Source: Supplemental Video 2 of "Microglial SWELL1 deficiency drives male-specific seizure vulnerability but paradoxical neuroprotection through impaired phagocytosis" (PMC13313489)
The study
The authors delete SWELL1, the essential VRAC subunit, from mouse microglia and test what this does to seizures, to neurons afterwards, and to microglia in culture.

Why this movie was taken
It belongs to a pair (Videos 1 and 2) that tests cell volume regulation in purified primary microglia from 2- to 7-day-old pups. One is presumably control and the other SWELL1 knockout (deletion induced with 4-OHT); the files do not say which genotype this one shows. Single-plane phase contrast, 20x objective, one panel, no fluorescent marker. The protocol is about 10 min in isotonic artificial CSF, then distilled water added at the well edge to make it 30% hypotonic (200-215 mOsm/L), and about 30 min more. One frame every 2 min; the printed clock runs from 0 to 42 min, and "Hypo" labels the hypotonic period. No scale bar visible in the frames seen.

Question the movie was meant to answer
How do the size and shape of these microglia change over time, before and after the medium is made hypotonic?

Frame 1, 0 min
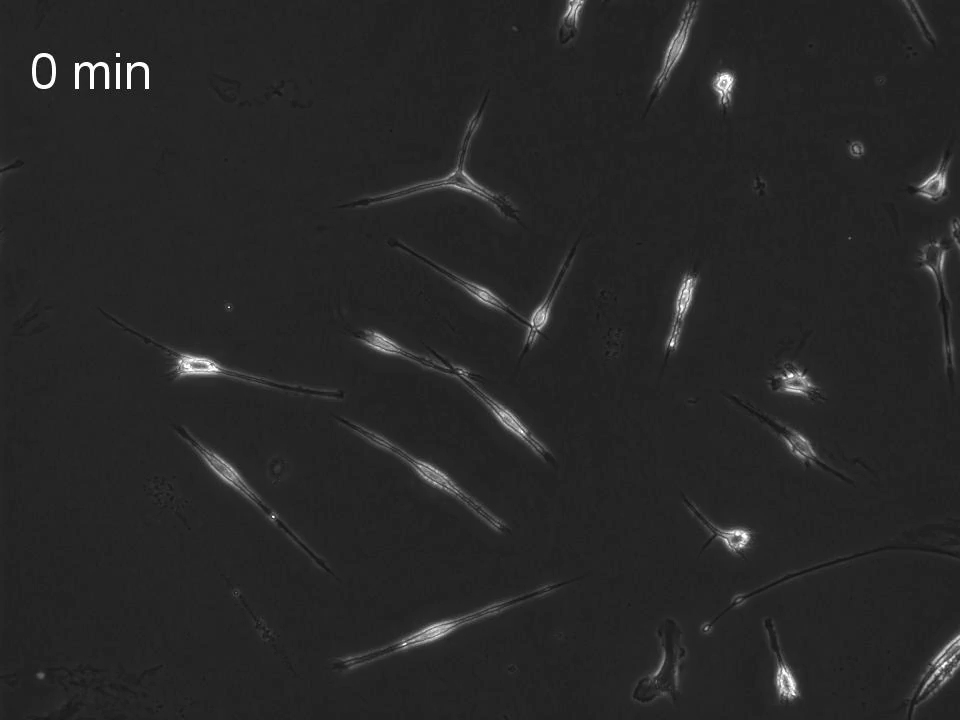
These are purified mouse microglia, the brain's resident immune cells, holding their resting shapes in isotonic medium. Most are slender and bipolar: the cell body bulges around the nucleus, and two long processes taper away from it. One cell near the upper middle has three arms, and a few others are compact with short, ragged protrusions, probably ruffles or retraction fibres. Phase contrast makes the thick cell bodies bright and haloed and leaves the thin processes dark, so it reports thickness and outline but not volume directly.

A cell's volume depends on the balance of solutes across its water-permeable membrane. When the medium is diluted, water enters and the cell swells. In other cells, swelling opens VRAC, which needs SWELL1; chloride and small organic osmolytes leave, potassium exits through its own channels, and water follows. This regulatory volume decrease brings the cell back toward its starting size.

The coming 30% dilution will test whether these cells swell, and whether they then recover or stay swollen, as impaired VRAC function would predict. The genotype is not given, and this frame cannot reveal it. The narrow somata and extended processes show no obvious swelling, making this the baseline; one frame cannot show how much the cells move or remodel on their own.

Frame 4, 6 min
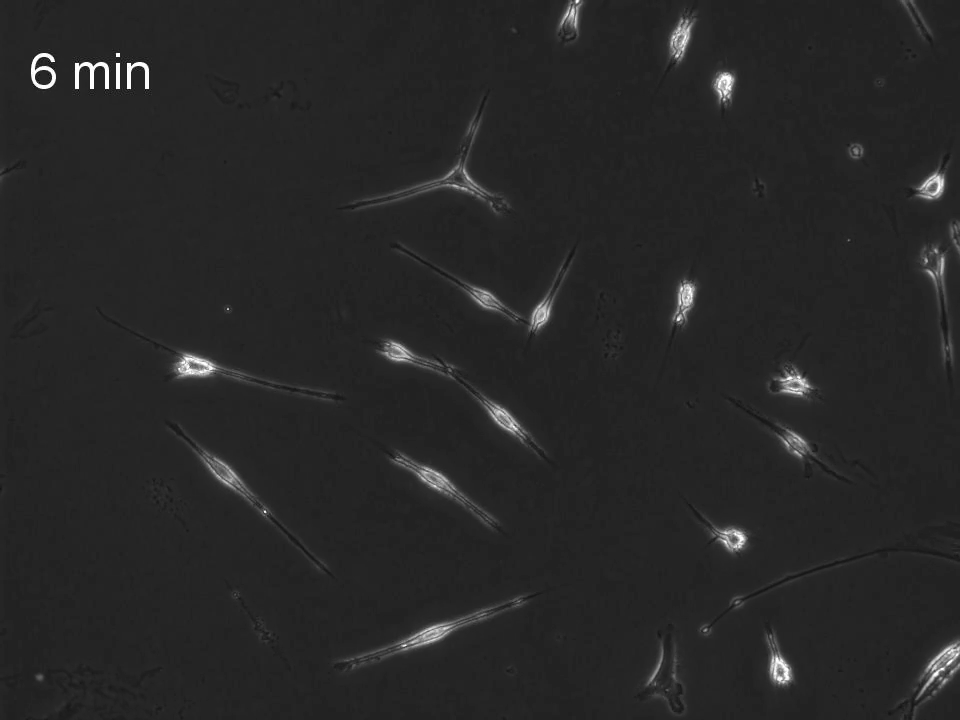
Some microglia are pulling in their processes while still in isotonic medium, so the baseline is less static than "holding their resting shapes" implied. The central bipolar cell withdraws much of one process, mostly between 2 and 4 min, leaving a faint thread, probably a retraction fibre still stuck to the substrate. The cell to its upper right and one near the top edge shorten into thicker, brighter bodies, while the three-armed cell and several bipolar neighbours barely change. A thin, flat cell near the bottom reshapes its lobed margin into a more tripod-like outline.

Actomyosin contraction and release of adhesions probably drive this retraction, drawing cytoplasm toward the soma. It could be ordinary motility or a reaction to the transfer into artificial CSF; the frames cannot separate these. Because a retracting cell can become rounder and brighter without gaining water, rounding alone after dilution will not prove swelling.

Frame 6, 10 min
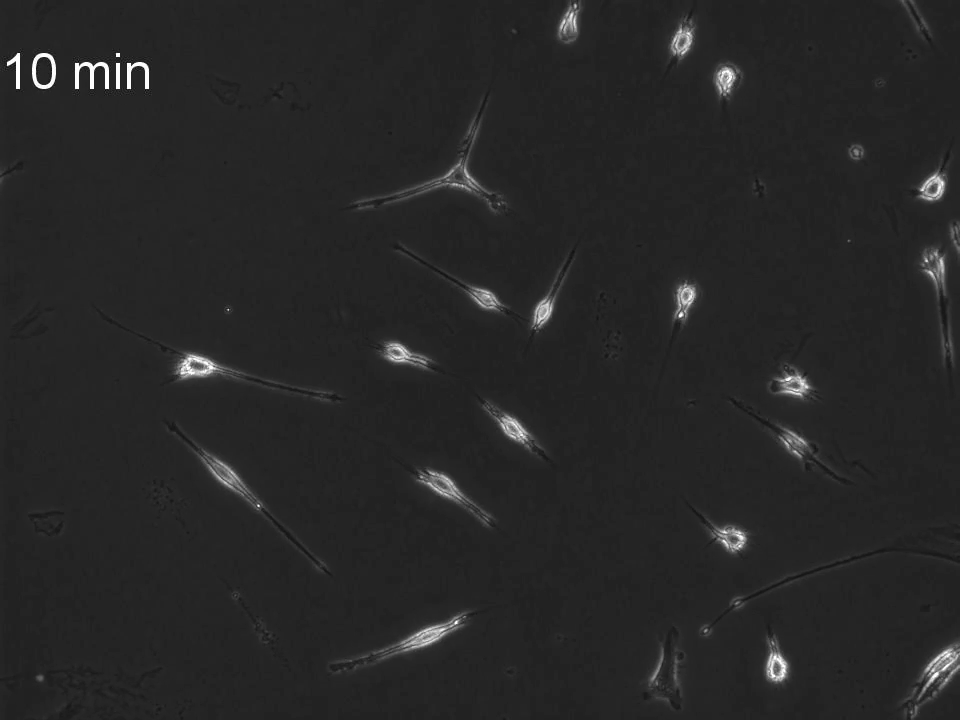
The microglia continue to shorten unevenly, with no "Hypo" label yet, so ongoing adhesion release and contraction remain the likeliest cause. Two bipolar cells lying end to end lose their overlap: both pull back their facing processes, mostly between 8 and 10 min, leaving a gap and two stubbier cells. Below them, the long bipolar cell near the bottom withdraws one arm, fastest between 6 and 8 min, while its opposite end stays anchored, and the central cell shortens a little more. The compact cell right of centre gathers into a rounded body by 8 min, trailing a thin arm. The three-armed cell and the long bipolar cell at the left hold their shape, so the retraction is local to particular cells and arms.

Several somata now show a clear centre inside a bright rim. This appears by 6 to 8 min in cells that are withdrawing processes, and somata across the field broaden only a few percent without dimming on average. Retracted cytoplasm making the cell body taller and rounder therefore explains it better than early water entry, although a small focus shift could add to it. Swelling from dilution should instead reach cells that are not retracting and dilute their contents.

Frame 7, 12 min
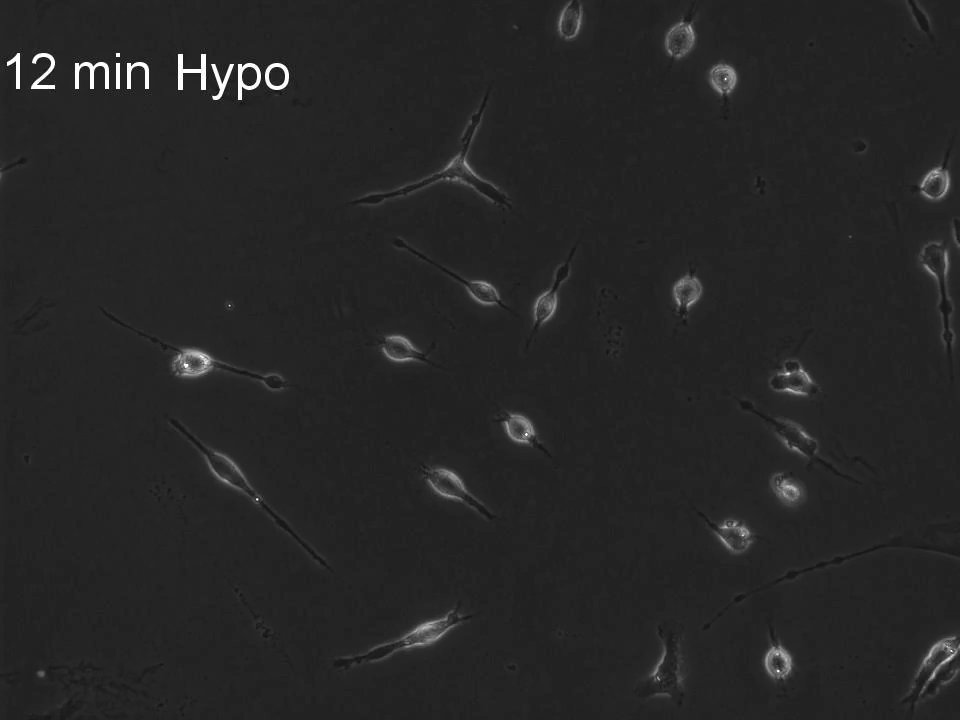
The microglia are taking up water: within 2 min of dilution, swelling appears across the field, including in cells that had not been retracting. Spindle-shaped somata become broad ovals with smooth, rounded rims, clearest in the central cell and its bipolar neighbours. The bright cell interiors dim, as expected if incoming water dilutes the cytoplasm, although the added fluid could also alter the phase optics.

The processes swell unevenly. The three-armed cell develops bulges along its arms, the long thin process at lower right becomes beaded, and the left bipolar cell shortens one arm, which now ends in a bulb. Beading of this kind follows osmotic shock in neurites, where raised membrane tension makes thin tubes unstable; the same mechanism probably acts here. The long bipolar cell at lower left changes least, perhaps because it is well spread.

This is the passive swelling phase, expected with or without SWELL1; recovery is the informative part. The new round cell at right probably drifted in with the added water.

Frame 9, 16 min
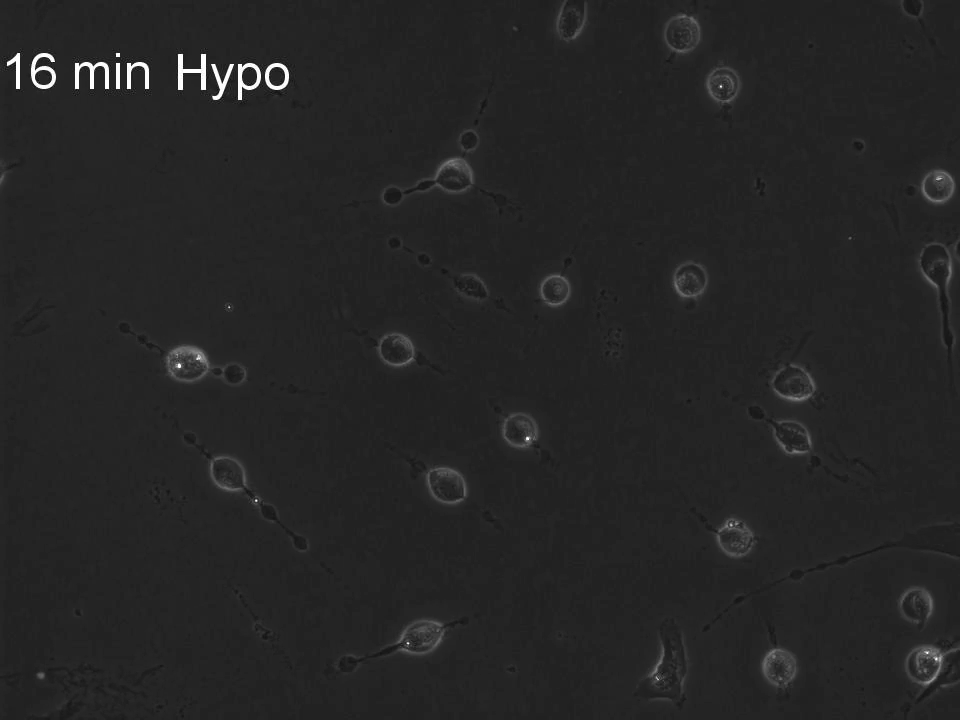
The microglia are still swelling, and no cell shows convincing volume recovery yet. Somata go from ovals to near-spheres between 12 and 14 min, then broaden more slowly to 16 min. Their cytoplasm keeps dimming, consistent with continued water entry. Part of the rounding is process cytoplasm moving into the soma: the centre of the three-armed cell balloons while its arms thin into strings of beads. High membrane tension and a weakened cortex or adhesions probably drive this pearling. The long bipolar cell at lower left now rounds and beads too, so it was delayed rather than resistant.

The bipolar cell below the three-armed cell behaves differently. It is a smooth, bright-rimmed sphere at 14 min, but by 16 min it is a dark, granular, irregular remnant. This abrupt loss suggests membrane rupture, though no dye confirms it. One such cell does not establish failed VRAC function, and four to six minutes is too early to judge regulatory volume decrease.

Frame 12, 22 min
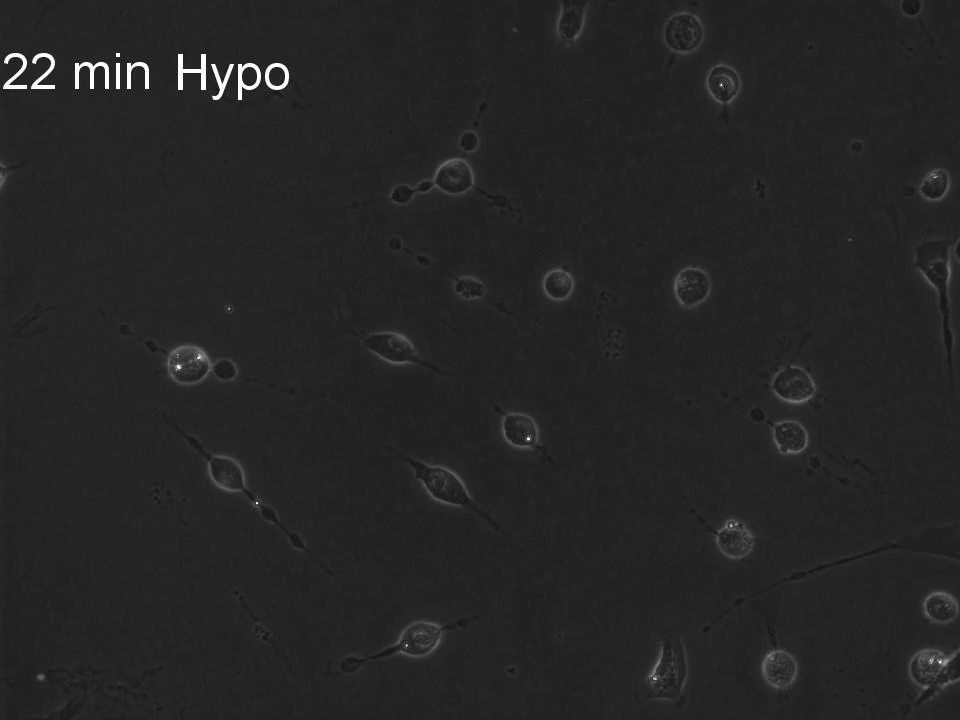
The microglia now diverge: some reshape in the dilute medium while others go on swelling. Two bipolar cells in the middle of the field go from near-spheres back to spindles, mostly between 18 and 20 min, with tapered arms along the tracks of their old processes. A cell at the right edge spreads its rounded body into an angular margin, and beads shrink or smooth on the lower-left bipolar cell and on the long process at lower right.

Re-elongation does not yet show that the spindles have lost water: their outlines cover no less area at 22 min than at 16 min, and their interiors are near their dimmest. Cortical repair and renewed adhesion, with cytoplasm flowing back into the arms, probably reshape them first. The clearest early shrinkage is in a compact cell at the right edge, whose footprint falls by about 14% between 16 and 18 min, as early regulatory volume decrease would predict, though contraction could contribute.

The left bipolar cell becomes rounder, the three-armed cell's soma and a sphere near the top edge enlarge by about a fifth to a third from 16 to 22 min, and several compact cells remain spherical. The granular remnant does not recover, strengthening the case for rupture. Such mixed responses cannot yet reveal the genotype, since cells may vary in timing, attachment or VRAC activity.

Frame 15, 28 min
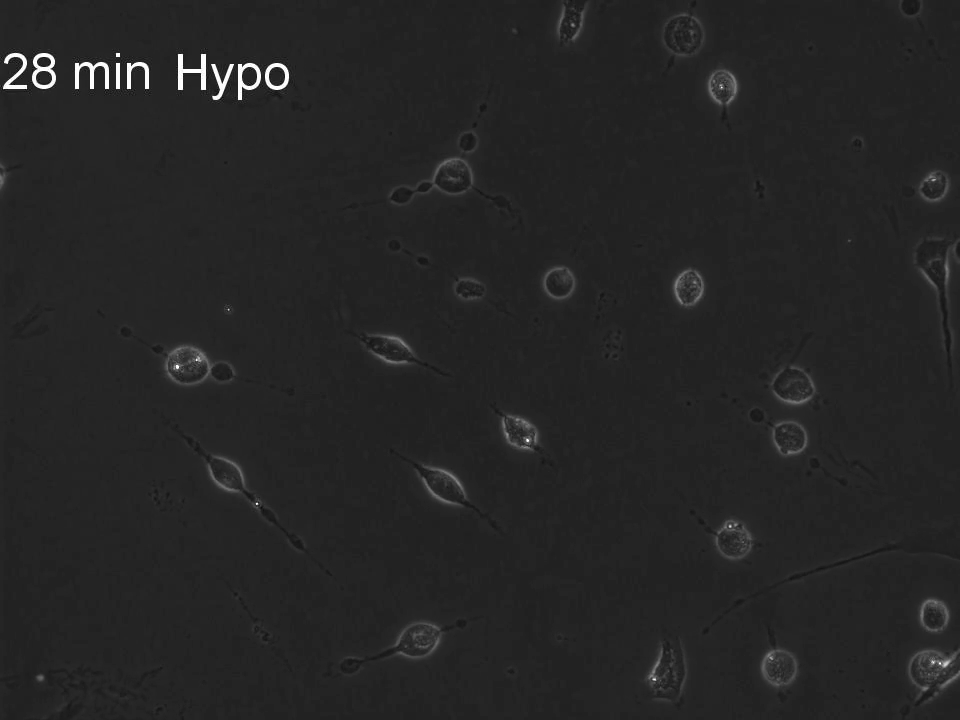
Volume recovery now extends to some compact microglia that were still spherical at 22 min. The compact cell to the right of centre narrows into a smaller oval, mostly between 22 and 24 min, and the one near the upper right and another at the right edge also shrink. Their interiors brighten and turn granular, reversing the earlier dimming, as expected if water leaves and the cytoplasm reconcentrates. Roughened margins on the oval and on the short bipolar cell beside the centre probably reflect surplus membrane folding as tension falls.

The two recovered spindles slim further. Because compact cells shrink without growing arms, this favours real volume loss over re-elongation alone, although a cell that contracts and grows taller could look similar.

The three-armed cell, the left bipolar cell and several spheres stay swollen about 18 min into dilution. Osmolyte efflux therefore probably works in some cells and is weak or late in others, which still does not settle the genotype.

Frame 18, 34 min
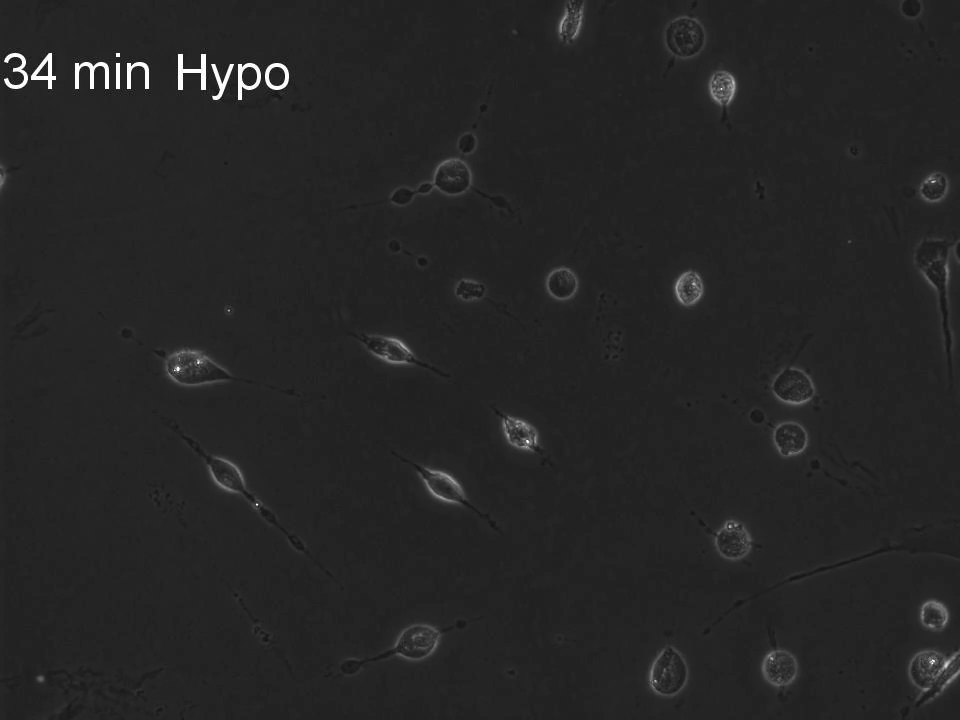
Volume recovery continues unevenly. The two recovered spindles slim slightly more and brighten, as do several compact cells, consistent with continued osmolyte and water loss.

The left bipolar microglial cell changes shape late. Its soma and the large bead beside it draw together by 30 min, then merge by 32 min into one teardrop tapering into the old arm. The bead's cytoplasm has rejoined the soma, probably because falling membrane tension and renewed cortical contraction let the narrow neck reopen. The merged cell covers about 10% less area than soma and bead did at 28 min, but its interior hardly brightens, so redistribution of cytoplasm explains the change at least as well as water loss.

The angular cell near the bottom goes the other way, closing into a teardrop and then a smooth, darker egg by 34 min. Late adhesion release, delayed swelling or membrane damage could each explain this.

The three-armed cell and several dim spheres barely change, and its beads stay in place. About 24 min into dilution, they may lack effective osmolyte efflux, or may have lost membrane integrity and with it the ability to regulate volume; without a viability dye, the movie cannot distinguish these.

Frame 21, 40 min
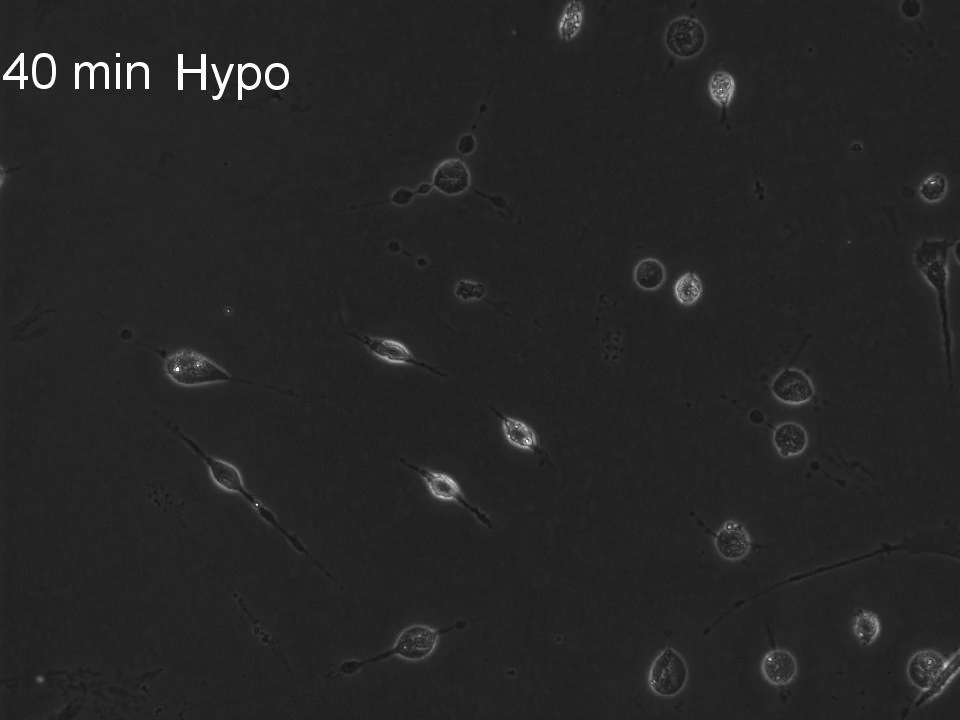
About 30 min into dilution, the microglia have separated into two groups, one still recovering and one staying swollen. The recovered spindles and compact cells go on shrinking and brightening, the spindles' footprints falling by nearly a tenth since 34 min, so their osmolyte and water loss probably continues. The lower spindle also draws in the tips of its arms slightly as its soma becomes more compact, so contraction and returning cytoplasm may contribute. The three-armed cell, the egg-shaped cell and the remaining dim spheres stay swollen.

Two poorly attached cells begin to move. Just above the recovered spindles, a dim sphere slides toward the bright compact cell to its right, barely until 36 min and then faster. It keeps its round shape and extends no protrusion, so it has probably lost its last adhesions and is drifting. After 36 min a brighter, notched cell near the lower right travels the opposite way without changing much in size. It is the cell that arrived when the water was added and had settled near the right edge, so it was probably never firmly attached and now tumbles in a local current.

The lasting failure of some cells fits weak osmolyte efflux or damaged membranes, but cells beside them recovered, so the genotype remains unresolved.

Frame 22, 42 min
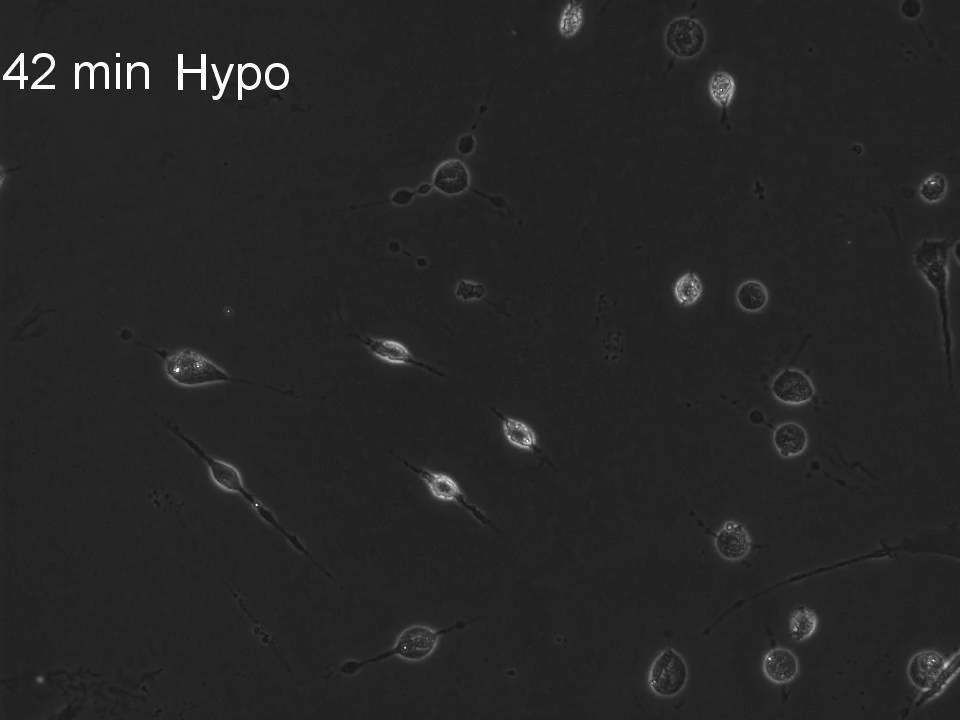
Two loosely held microglia keep moving, while the attached cells keep to their separate courses about 30 min into dilution. The dim sphere passes the bright compact cell and travels about three of its own diameters in 2 min, staying smooth and round. The compact cell stays in place, so it is still anchored, and the passing sphere shows no sign of being drawn to it. The bright, notched cell near the lower right covers about two diameters the opposite way. That is very fast for a crawling microglial cell and no leading edge is visible, so it is most likely tumbling passively; the opposite directions suggest local eddies.

The two upper spindles are still shrinking, by about 2.5% of their footprint in these 2 min, close to their pace since 34 min, so they have not reached a plateau. The three-armed cell and anchored spheres change by less than about 2% and stay swollen, as does the egg-shaped cell. The movie ends with partial, uneven volume recovery that is still under way in some cells. Comparing how many cells recover in the paired movie, ideally with a viability dye, would test whether SWELL1 accounts for this.

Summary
Microglial volume follows solute balance: dilution drives water in, and cells recover by releasing chloride, potassium and organic osmolytes, with water following. VRAC, which requires SWELL1, is a known chloride and osmolyte route in other cells. In isotonic medium (0-10 min), these microglia were mostly slender and bipolar, but several withdrew processes, probably by contraction and adhesion release. By 12 min, swelling had begun across the field. Somata became ovals and then near-spheres by 14-16 min, their interiors dimmed, and many processes pearled into beads, probably under raised membrane tension. One cell collapsed into a granular remnant by 16 min, suggesting rupture.

From 18-22 min the cells diverged. Two central cells returned to spindles, at first without a smaller footprint, and from 22 min they and several compact cells shrank and brightened. The left bipolar cell became a teardrop by 32 min with little brightening. The three-armed cell and several spheres stayed swollen. At 42 min the recovering spindles were still shrinking, while two loosely held cells, one of which had arrived with the added water, were displaced.

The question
The movie answers the question partly. Before dilution (0 to 10 min), most microglia keep elongated shapes, though several shorten. After dilution, somata broaden and round while processes thin and bead (12-16 min; still clear at 22 min). Some cells then narrow, brighten or regain tapered arms (22, 34 and 42 min), consistent with regulatory volume decrease, but many remain round and beaded to the end. Recovery is therefore slow, partial and uneven. Shape change is clear; volume change is inferred, because a single phase-contrast plane does not measure height.

The paired movie (Video 1) recovers sooner. In both, median cell brightness, a rough sign of how concentrated the cell contents are, falls to about 63% of its 10 min value by 12 min. In the pair that is the minimum, and it is near 90% by 24 min; here it sinks to about a third at 18-24 min and is only about half at 42 min (18 cells in each). BV-2 microglial cells complete volume recovery within about 10 min of hypotonic exposure (PMC6678294). The study reports reduced volume recovery in SWELL1-knockout microglia, so this is probably the knockout, but the file does not say so. The pair's cells were more compact at the start, and one field of each cannot show that SWELL1 causes the difference.

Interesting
1. Neighbouring microglia recover or stay swollen in the same bath. They may differ in VRAC activity, membrane integrity or, if this is the knockout, deletion efficiency. The divergence is clear; its cause is not. Volume imaging with a viability dye, followed by SWELL1 staining of the same cells, would test this.

2. Beads can outlast their soma. The cell below the three-armed cell collapses, yet two beads on its former process persist to 42 min. Narrow necks may have closed and isolated them before rupture, whereas the left bipolar cell's bead rejoins its soma. Persistence is clear; sealing is a guess. Cytosolic GFP photobleaching and a membrane dye would test continuity.

3. Process withdrawal precedes the "Hypo" label, so later rounding may combine retraction with swelling. Somata in the paired movie also broaden by about 9% before its label, so transfer into artificial CSF may disturb both cultures. The retraction is clear, but its trigger is unknown. Longer isotonic baselines, a sham isotonic addition and myosin inhibition would separate transfer stress, contraction and osmotic effects.

